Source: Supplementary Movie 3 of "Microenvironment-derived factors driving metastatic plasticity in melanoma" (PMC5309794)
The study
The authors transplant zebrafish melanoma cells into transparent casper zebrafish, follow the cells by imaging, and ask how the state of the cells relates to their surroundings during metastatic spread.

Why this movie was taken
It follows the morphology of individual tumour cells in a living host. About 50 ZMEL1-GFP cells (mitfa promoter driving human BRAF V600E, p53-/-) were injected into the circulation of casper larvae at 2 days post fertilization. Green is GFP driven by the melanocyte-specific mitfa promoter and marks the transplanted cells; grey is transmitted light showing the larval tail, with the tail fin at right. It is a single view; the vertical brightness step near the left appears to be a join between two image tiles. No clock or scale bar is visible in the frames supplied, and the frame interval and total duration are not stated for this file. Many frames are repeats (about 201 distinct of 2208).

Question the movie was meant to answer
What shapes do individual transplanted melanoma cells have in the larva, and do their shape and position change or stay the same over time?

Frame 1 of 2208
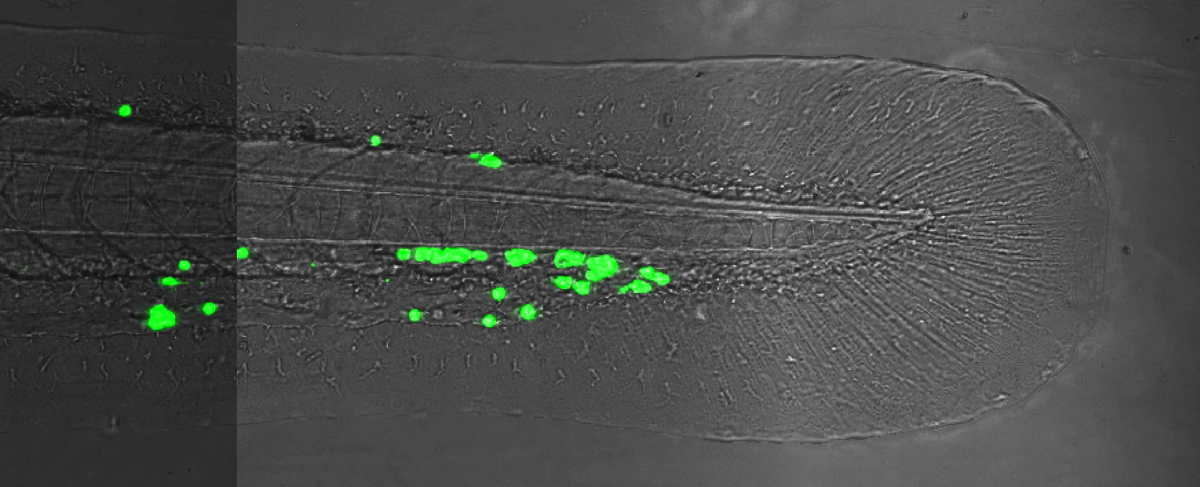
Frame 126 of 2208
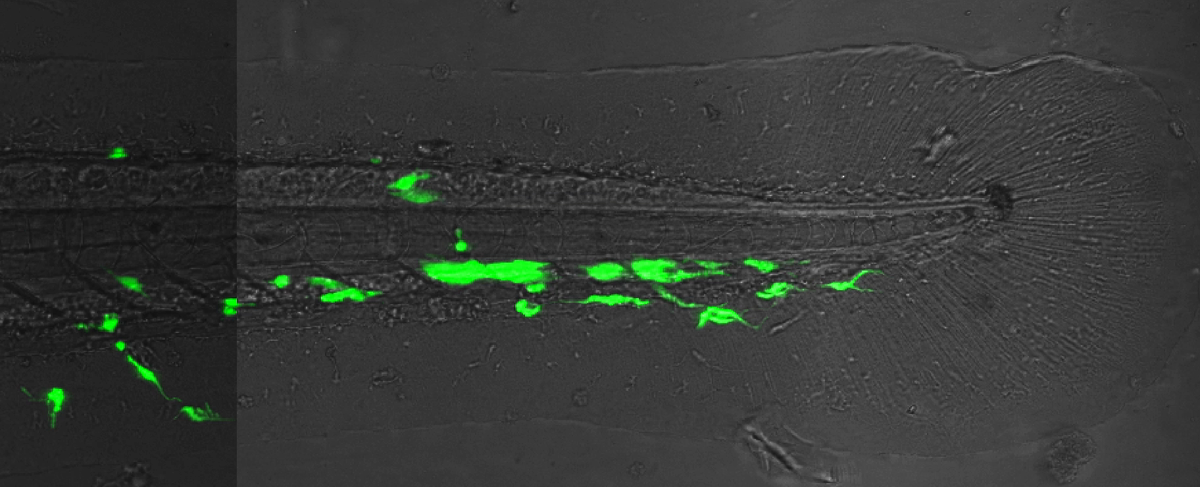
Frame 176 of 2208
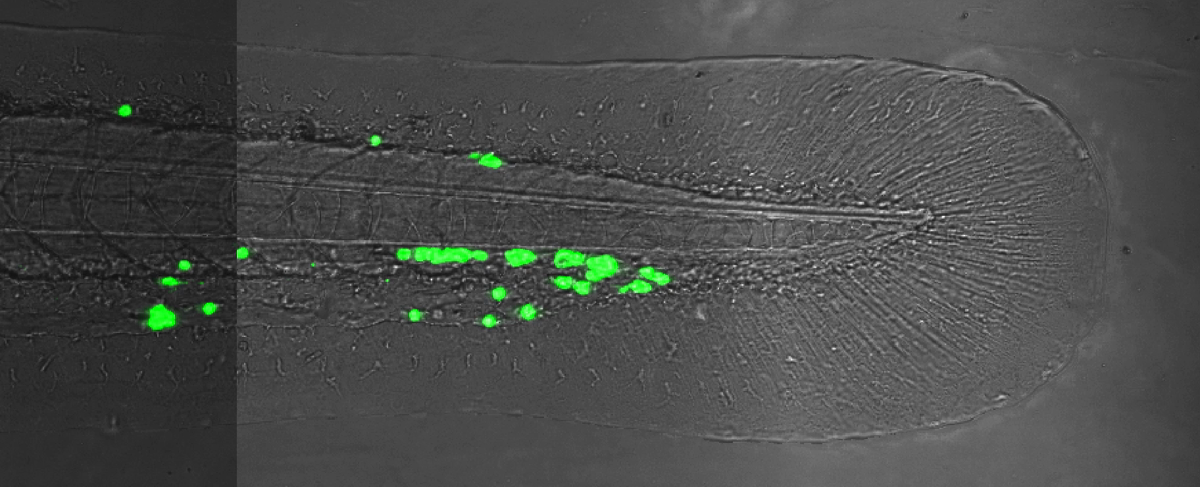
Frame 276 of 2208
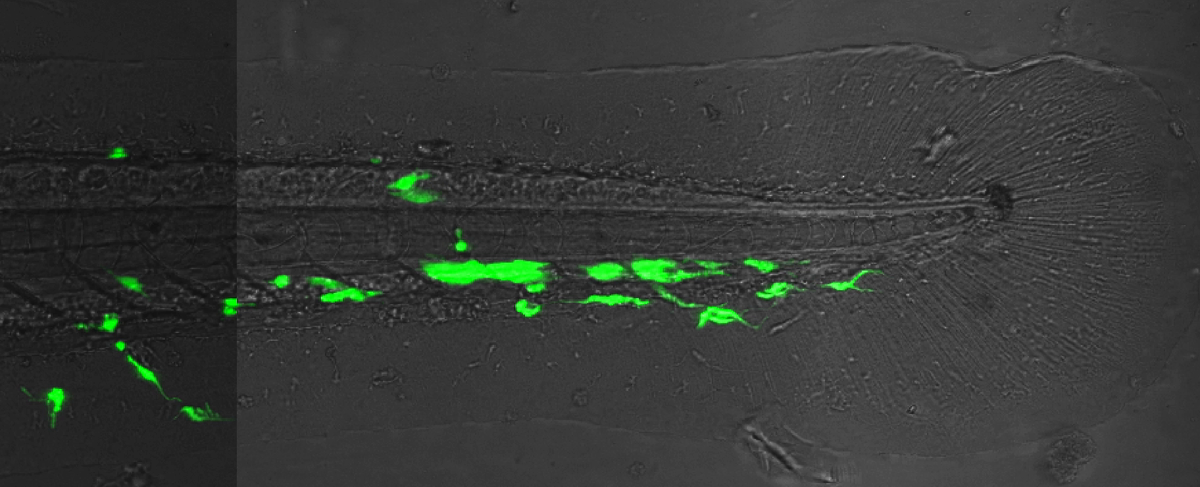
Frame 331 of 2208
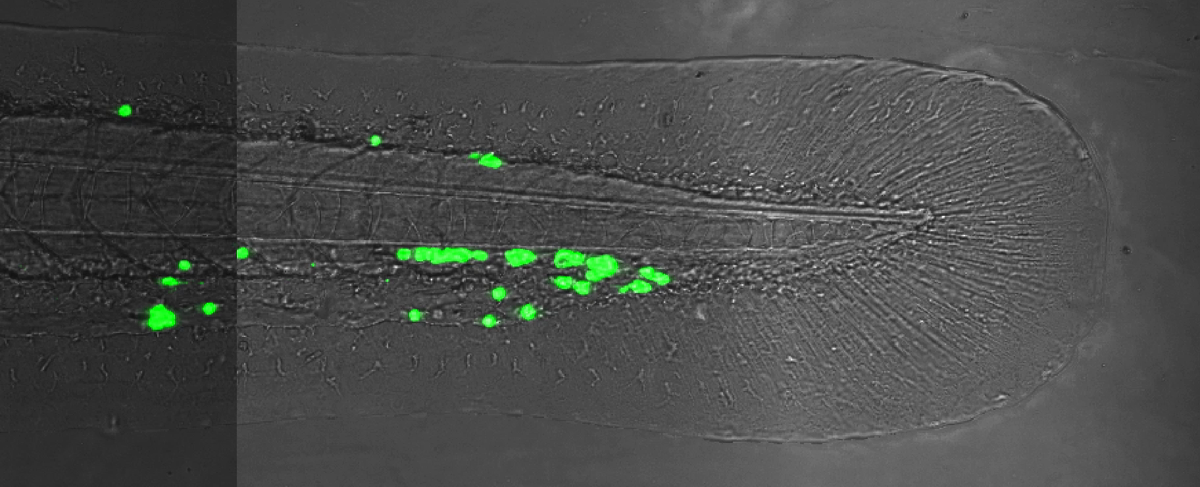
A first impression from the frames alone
Round, lodged melanoma cells diversify into spindles, stars and a cohesive mass within one host. Seen: at the opening nearly every isolated cell is round or oval. By the late images the same tail holds spindles, branched cells, a thick two-lobed arterial mass and small round bodies, while GFP persists. Inference: a shared cell line takes on different forms depending on where each cell lodges, which suggests the site helps set cell state. Pre-existing differences between cells are not excluded, and stable GFP does not prove that mitfa promoter activity continues.

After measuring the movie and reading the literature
Round transplanted melanoma cells spread and branch
In one larval fish tail, transplanted melanoma cells go from mostly round (10 of 15 objects) to mostly spindle-shaped or irregular (3 of 14, then 7 of 22 still round), largely as the source paper reports; the movie does not show that the place where a cell lodges decides its shape.

Three things cannot be tested in this movie: whether cells have left vessels, whether they have differentiated, and whether site causes shape. It has no vessel or state marker and shows one larva in about 14 distinct images, looped 15 times.

What is seen is a loss of roundness. Round objects fall from 10 of 15 to 3 of 14 at frame 113 and 7 of 22 at frame 129; elongated ones rise from 4 of 15 to 9 of 14 and 12 of 22. Median aspect ratio rises from 1.20 to 2.81 and 2.11, in the same direction at three thresholds. The tail lengthens about 10% in the image, but a synthetic stretch of that size raises aspect ratio only to 1.29. Spindles, stars in the ventral fin, a two-lobed axial mass and a few compact bodies coexist late, as the reader said. The start is not uniform: axial cells are already clumped. GFP persists but is too saturated to measure.

Some counts go against a simple story. Objects with two or more detected projections rise from 0 of 15 to 7 of 21 at frame 117, then drop to 3 of 22; my detector undercounts spindles. Two followed objects change shape without changing site. None of eight coarse site tests shows a difference, though numbers are too small to exclude one, and branched objects occur outside the fin. So the inference that site helps set form is neither shown nor refuted. Spreading and migration after arrest is the likeliest account; differentiation may contribute.

The paper reports the main change. It cites this movie for dendritic cells within 57 hours, shows a branching fin cell in Fig. 1c,d, and counts 0 of 43 cells dendritic at day 1 against 83% of 41 at day 5 (Supplementary Fig. 1). Fig. 2 shows later pigment-gene gain. In passages read I found no shape-by-site count. The nearest other paper, PMC5613480, has the same line making long protrusions after leaving vessels and later losing them in adults, so reversal is also known in kind. The two other movies cannot test this.

What is left is small: one of two neighbouring clumps stays whole while the other splits, in one fish. The whole one did not become smoother, and the split is less marked at a lower threshold. Many larvae with nuclear and vessel labels would be needed.

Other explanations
1. Site stably sets form (the reader's inference): about 20% as a major cause. For: clear stars in the fin at frame 113, where all 3 of the fin objects (two of them multi-cell) have at least 2 projections. Against: 2 of the 3 small branched objects at frame 113 lie outside the fin; at frame 129 none of the four clearest fin objects scores at least 2 and the 3 small branched objects lie elsewhere, in the plexus or distal axial strip (sites assigned by eye). Coarse four-site comparison: no difference in 0 of 8 tests (4 images x 2 measures, all p>0.068), with only 1-10 objects per site, so an effect is not excluded. Two followed objects changed shape without changing site: a body over the notochord rounds (frames 69-129) and a fin spindle, probably the same cell, becomes compact (frames 117-129).
2. Reversible shape change during migration: about 60% as a contributor. For: those 2 objects and the drop in branching. Against: round share stays below the start in every late image measured; only 2 objects followed, by eye.
3. Pre-existing differences between cells: about 25% as a contributor; untested, no barcode or sorted cells.
4. Crowding keeps the axial mass together: about 30%. For: it forms from adjacent groups and stays one object at all 3 thresholds. Against: the neighbouring clump of similar size splits.
5. Drift, stretch, focus or display: under 5%. Area gain may still be spreading or depth change rather than growth.

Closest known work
PMC5309794 (source, passages opened): same movie, same round-to-dendritic conclusion; no shape-by-site count.
PMC5613480 (passages opened; nearest other paper): same ZMEL1 line, adult casper, labelled vessels; extravasation at 1-6 days, many extravascular cells make long protrusions that are later lost (164 cells, 3 fish). Same: protrusion and its reversal. Differs: adult host, no shape by site in the passages read.
PMC6041265 (passages opened): human melanoma cells taper and protrude on vessels in co-culture and 2 dpf zebrafish; stationary cells in co-culture stay round.
PMC7226630 (passages opened): prostate cancer cells exit at the caudal plexus, invade the tail fin, change EMT markers.
PMC8495265 (abstract only): tumour clusters leave vessels as units.
Left as new: only that shapes coexist, and that two neighbouring clumps differ, in one larva.

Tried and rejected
Loops as replicates: copies. Stretch, drift, blur as cause: insufficient. GFP as state readout: saturated. Site comparison: 0 of 8 tests positive, too few objects to exclude an effect. Steady gain of branching: not supported, it drops in the last image. My earlier wording that one clump compacts into a smooth mass: withdrawn, its solidity falls. Area growth as proliferation: not separable from spreading or depth. Other movies as repeats: wrong scale. Matching this larva to Fig. 1c or fixing the frame interval: not established. Searches for shape scored by niche gave no direct match among open titles and abstracts.

